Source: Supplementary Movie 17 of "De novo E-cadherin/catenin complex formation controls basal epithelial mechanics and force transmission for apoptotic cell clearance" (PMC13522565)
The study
The authors induce apoptosis in a scattered subset of cells in early zebrafish embryos by mosaic expression of the pro-apoptotic protein Bax, film living embryos, and test what E-cadherin and its catenin partners do in how the outer surface epithelium deals with dying cells.

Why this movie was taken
It compares a control embryo (left) with an embryo injected at the 1-cell stage with α-catenin morpholino, to lower α-catenin (right). Top panels show the surface epithelium, bottom panels the embryo interior, as labelled. Cyan is Lifeact-GFP, reporting F-actin; red is Lyn-tdTomato, a membrane marker co-expressed with Bax, marking apoptotic targets (Bax+ cells) and their material if taken up. Confocal stacks; clocks (h:min:s) run from 0 to about 2 h, with slightly different end times left and right. The exact starting stage and the scale bar length are not stated for this movie.

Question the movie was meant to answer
How does the distribution of apoptotic material between epithelium and interior change over time in each embryo, and does lowering α-catenin make a difference?

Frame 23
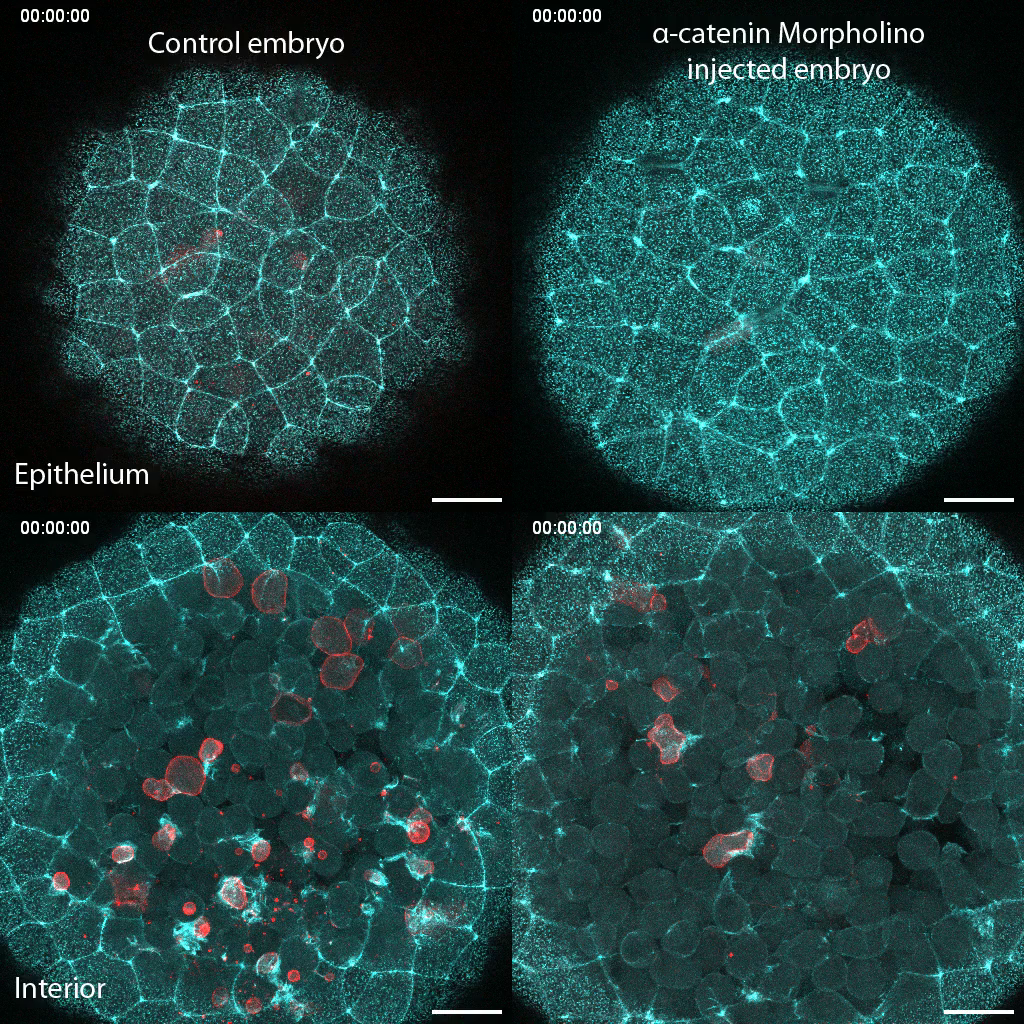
The film shows a zebrafish embryo at about the blastula stage, before it has professional phagocytes. A one-cell-thick surface epithelium, the enveloping layer, covers loosely packed, rounded deep cells. Earlier work showed that this epithelium clears dying cells itself, by extending actin-driven phagocytic cups and also arm-like protrusions that push targets along. α-Catenin couples E-cadherin complexes to F-actin, so lowering it tests whether that link is needed to take up Bax+ cells.

At the start, apoptotic material lies almost entirely in the interior of both embryos, and the epithelium carries only faint traces of Lyn-tdTomato. The control is already well into cell death: smooth, rounded Bax+ cells coexist with shrunken bodies and many small fragments. Dense Lifeact patches sit against several of these targets, probably cups or protrusions from overlying epithelial cells, although actin within the dying cells could contribute. The morphant holds fewer, mostly larger and misshapen Bax+ bodies. At least two have brush-like F-actin on one side, so actin can still assemble near targets.

The morphant epithelium remains continuous, with F-actin at borders and vertices, so any knockdown has not broken up the sheet. Because the embryos begin with different target loads, each is best judged against its own starting state.

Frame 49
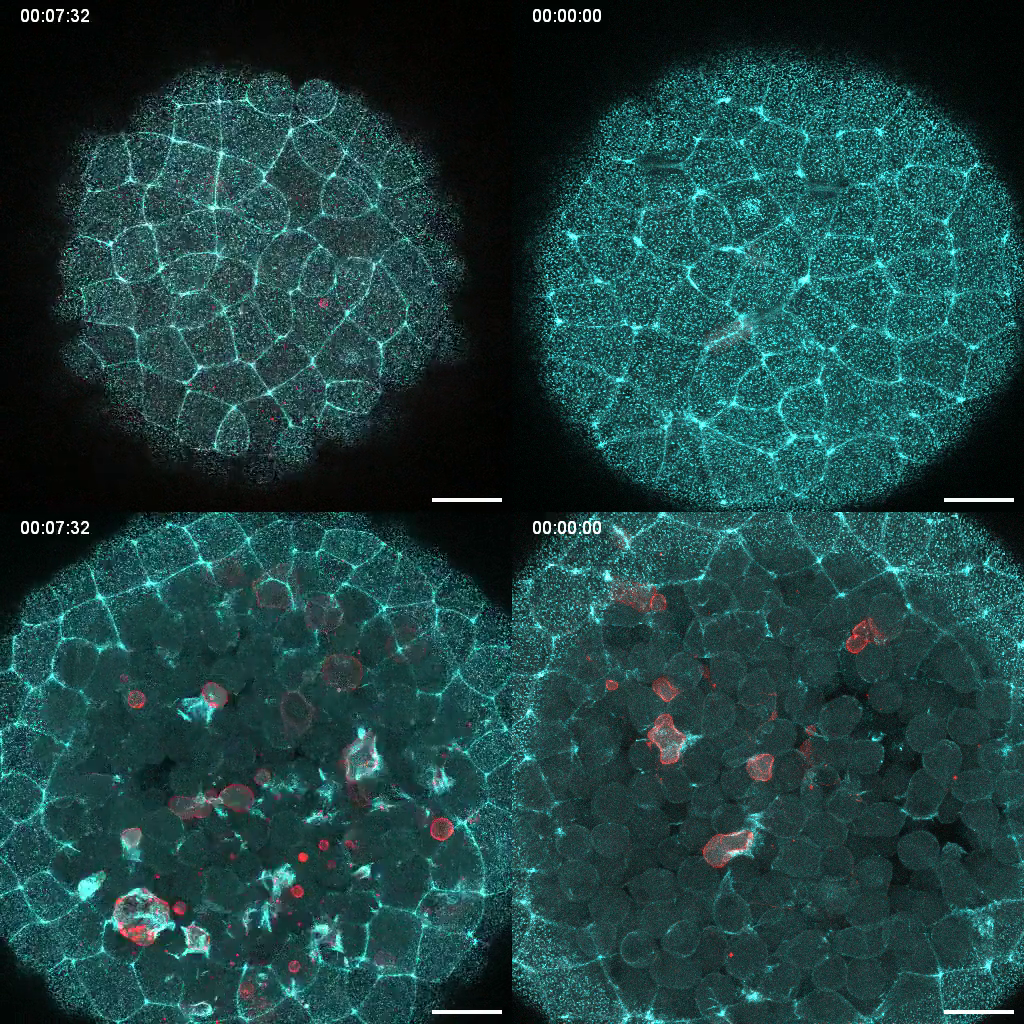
In the control, the response to dying cells has intensified within minutes: F-actin now forms dense, folded structures around several Bax+ targets. The clearest is a large body near the interior's margin. A Bax+ cell in about that place had little Lifeact at the start and by 1.5 min was angular and rich in Lyn-tdTomato; if it is the same cell, F-actin covered it in roughly six minutes. Such rapid coverage fits an actin-driven phagocytic cup spreading over a target, though cortical contraction or blebbing in the dying cell could look similar. Other Lifeact patches have little or no Bax+ material beside them, so they are probably protrusions from living cells.

The interior shows fewer scattered fragments, but this is not evidence of clearance. Most of the drop comes in one step between 1.5 and 3 min, when smooth, unengaged Bax+ cells dim too, so a change in depth or recording explains it better. The epithelium loses its faint traces over the same minutes and gains only a small spot.

The morphant's clock still reads zero, so its unchanged appearance says nothing about α-catenin.

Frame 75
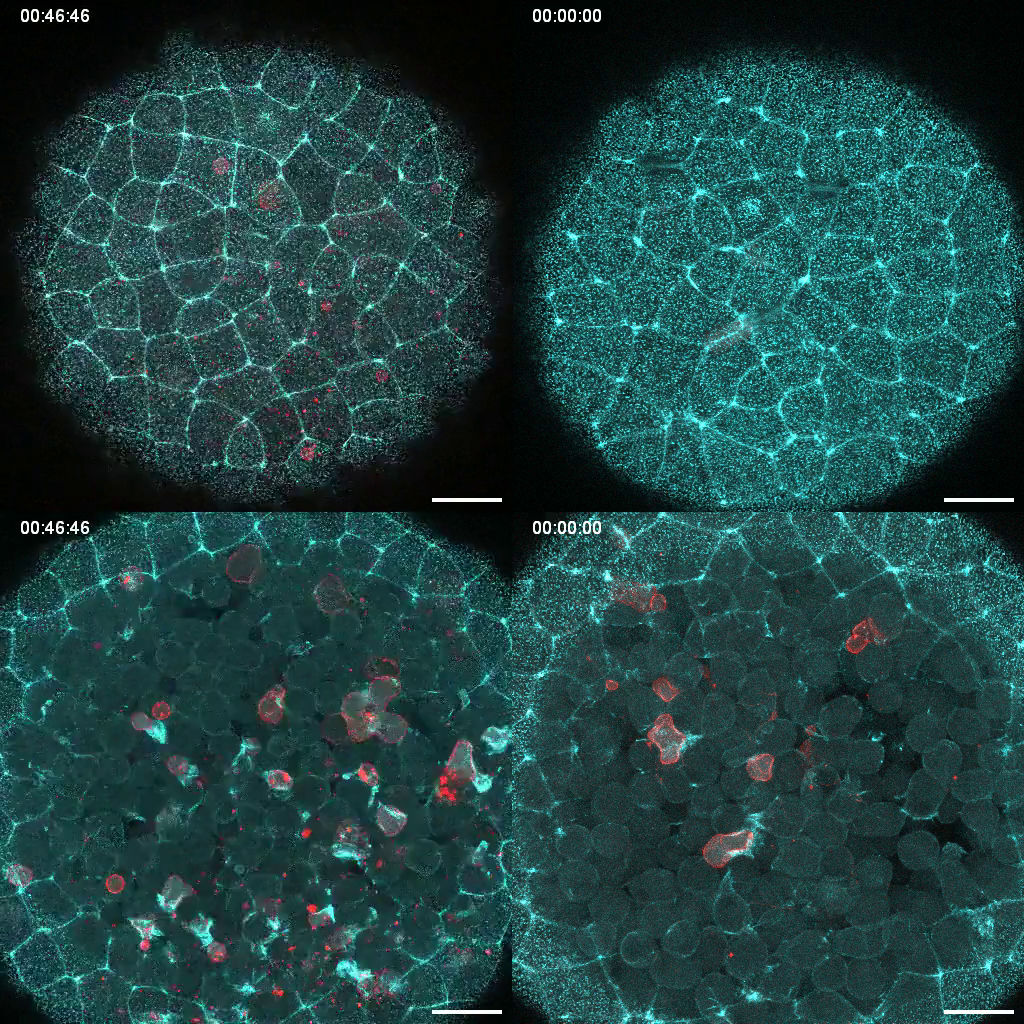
The control epithelium is now accumulating apoptotic material, the first clear sign of uptake in this film. Lyn-tdTomato spots build up gradually across the surface layer from about 13 min, and by 46 min several rounded bodies lie within epithelial cell outlines. Most have no dense Lifeact shell, as expected of phagosomes that have closed and shed their actin, though bodies just beneath the cells could look similar. More of the surface is also in view, which may add a little to the gain.

The interior is not emptied, probably because death keeps supplying targets: smooth Bax+ cells remain beside shrunken bodies and fragments. F-actin patches form and vanish within minutes, but large targets hold them longer. The big body covered by F-actin near the margin keeps partial coverage until about 13.5 min, shrinks sharply by 15 min and leaves only fragments and F-actin by 16.5 min. A second, angular mass gathers from several Bax+ lobes at about 12 min, carries F-actin throughout, and persists until about 36 min. It then comes apart stepwise, leaving only small, F-actin-capped pieces by 39–40 min. Break-up, piecemeal uptake or displacement out of depth could explain both.

The morphant's clock still reads zero, so no comparison is possible yet.

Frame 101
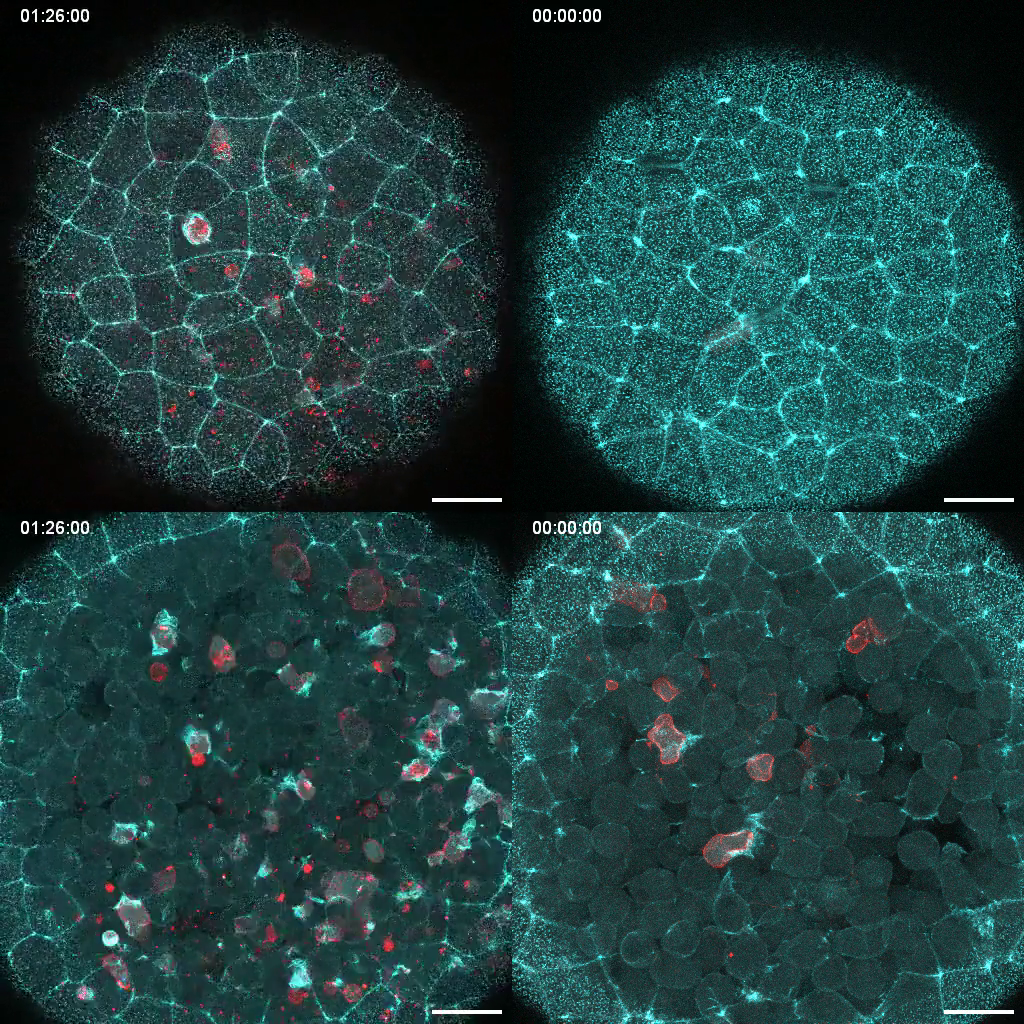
The control epithelium keeps taking up apoptotic material while death in the interior supplies more. Small Lyn-tdTomato spots now dot many epithelial cells, alongside several larger bodies. Dense Lifeact around individual bodies comes and goes in this layer, and by 86 min one large body has a thick F-actin shell inside an epithelial outline. This is probably a late cup or a newly formed phagosome, while the bodies without shells may be older phagosomes. The small spots could be engulfed fragments or breakdown products of larger phagosomes.

In the interior, F-actin partly surrounds a cluster of fragments from about 53 to 60 min, and the group is no longer recognisable by 66 min. Another target stays capped or ringed by F-actin from about 66 to 86 min, so engagement can be prolonged. A rounded Bax+ body beside it stays largely free of Lifeact, as do large, smooth Bax+ cells near the margin, which are probably still intact. Bax expression alone therefore seems insufficient to trigger engagement.

The morphant's clock remains at zero.

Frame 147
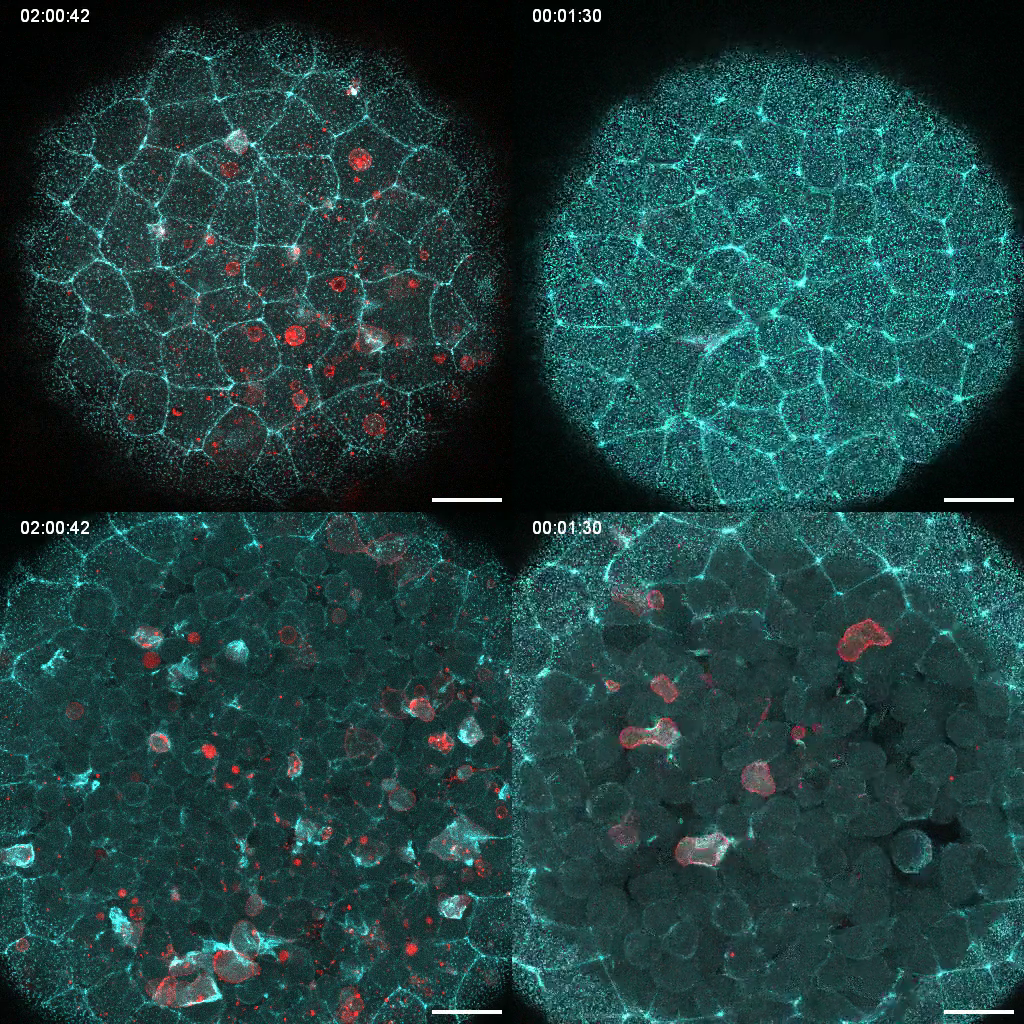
The control epithelium ends its two hours holding much more apoptotic material than it began with, as bodies taken up earlier are retained and others join them. One large body stays in this layer from about 96 min to the end. Another is fully ringed by F-actin at about 109 min, keeps an F-actin cap on one side until about 115 min, and lies bare in the same place by 118 min. This supports the idea that phagosomes shed their actin after closing, here over less than ten minutes. Most of the final bodies are round, several with a Lyn-tdTomato rim, as expected of enclosed material. The interior still holds Bax+ cells, fragments and F-actin-rich masses, so clearance is substantial but incomplete.

The morphant now starts to move. Within 90 seconds, its Bax+ bodies change shape: one crumpled body becomes a larger, bean-like form and another a dumbbell, while F-actin beside two targets rearranges. Contraction or blebbing of the dying cells could drive this, as could pushing by neighbours. Its actin is clearly dynamic, but the epithelium shows no clear gain yet, and 90 seconds is too short to judge uptake.

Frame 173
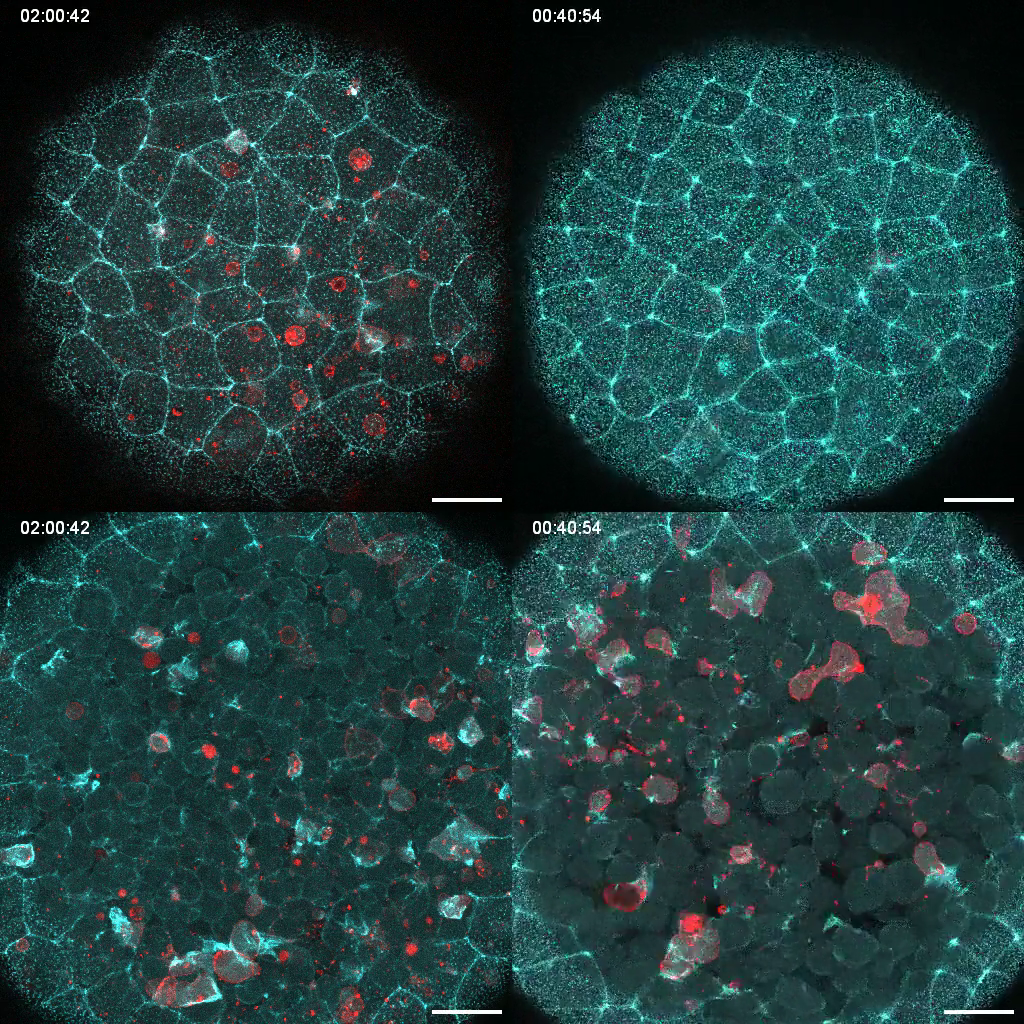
In the α-catenin morphant, cell death is now well under way, but the dead material stays in the interior instead of building up in the epithelium. Bax+ bodies become more numerous, and from about 21 min small Lyn-tdTomato fragments spread between the deep cells, probably as dying cells break apart. Other Bax+ cells remain large and lobed, consistent with blebbing or contraction.

Epithelial cells probably still detect and contact targets: a star-shaped F-actin burst abuts a Bax+ body at 15 min and is gone by 21 min, while new patches form elsewhere. Yet the surface layer, still continuous, shows only faint traces, whereas the control held several rounded bodies by 46 min. This suggests that α-catenin is needed less for actin assembly than for turning contact into uptake, perhaps by anchoring the cup to its target.

The morphant's later fragmentation could also delay uptake, and some bodies at the interior's margin overlap epithelial outlines, so limited uptake remains possible. The control's clock has stopped.

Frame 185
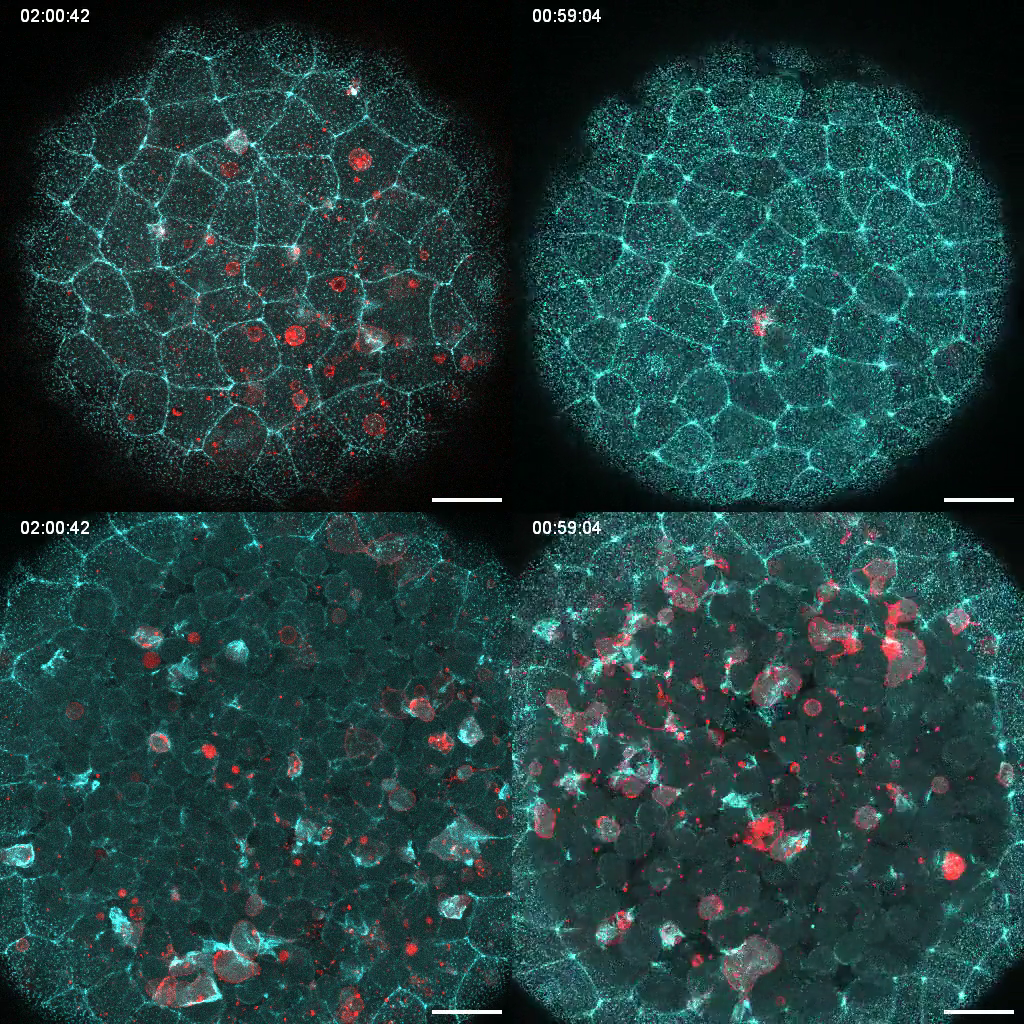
The α-catenin morphant keeps building actin on its dying cells, yet almost none of them end up in the epithelium. Bax+ bodies and fragments become more numerous in the interior, and Lifeact patches multiply among them, which strengthens the case that contact and actin assembly persist.

One dense, Lyn-tdTomato-rich mass shows this repeatedly: F-actin partly covers it at about 47 min, fans out from one side at 48–50 min, flanks or rings it at 53–57 min, and by 59 min lies mostly against a neighbouring body. The epithelium's main spot sits directly above this mass. It is faint at 45 min, bright at 48.5 min, and follows the mass as it moves, crossing surface-cell borders. A phagosome would stay within its own cell, so this is probably the top of the same target, pressed against or partly cupped by successive surface cells. A smaller spot with F-actin appears briefly at 57.5 min over a second dense body, another contact that does not last. Such repeated, shifting engagement fits cups that form but fail to hold or close, though slow uptake or cortical actin in the target could look similar.

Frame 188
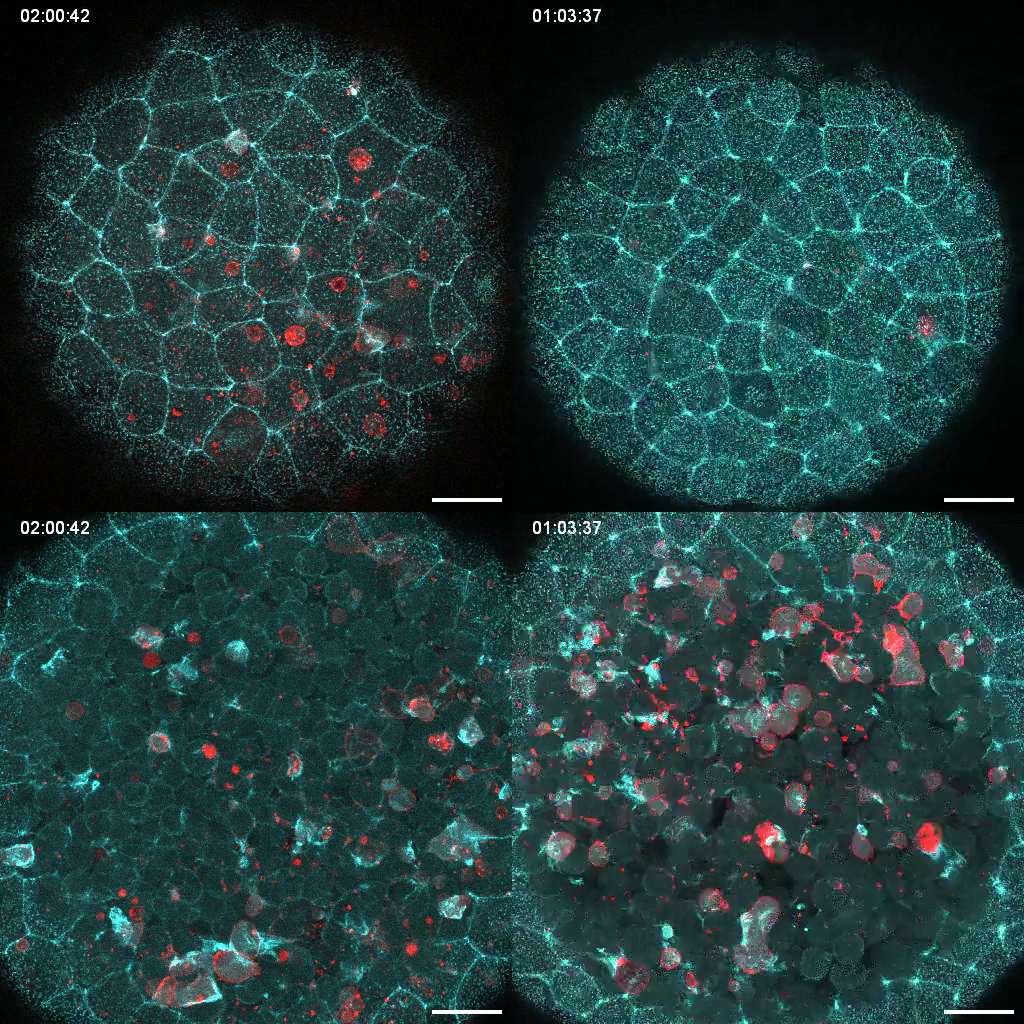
Dying cells in the α-catenin morphant are still pressed, gripped and moved, but apoptotic material is not building up in the epithelium. The surface spot is still visible at about 60.5 min and gone by 62 min, while the dense Bax+ mass beneath it stays in the interior with F-actin on part of its surface. This supports reading the spot as passing contact, not a completed phagosome.

A second dense body appears to be pushed. F-actin gathers on one side of it from about 60.5 min; between 62 and 63.5 min the body shifts roughly its own width away, leaving actin strands behind. This fits an epithelial arm, though crowding could also displace it. A surface spot, seen only briefly over this body some six minutes earlier, lies over it again, so contact or early uptake is possible there.

Elsewhere, one Bax+ body gives way to a cluster of smooth lobes, probably blebs, and thin Lyn-tdTomato threads stretch between bodies, so death continues to outpace clearance.

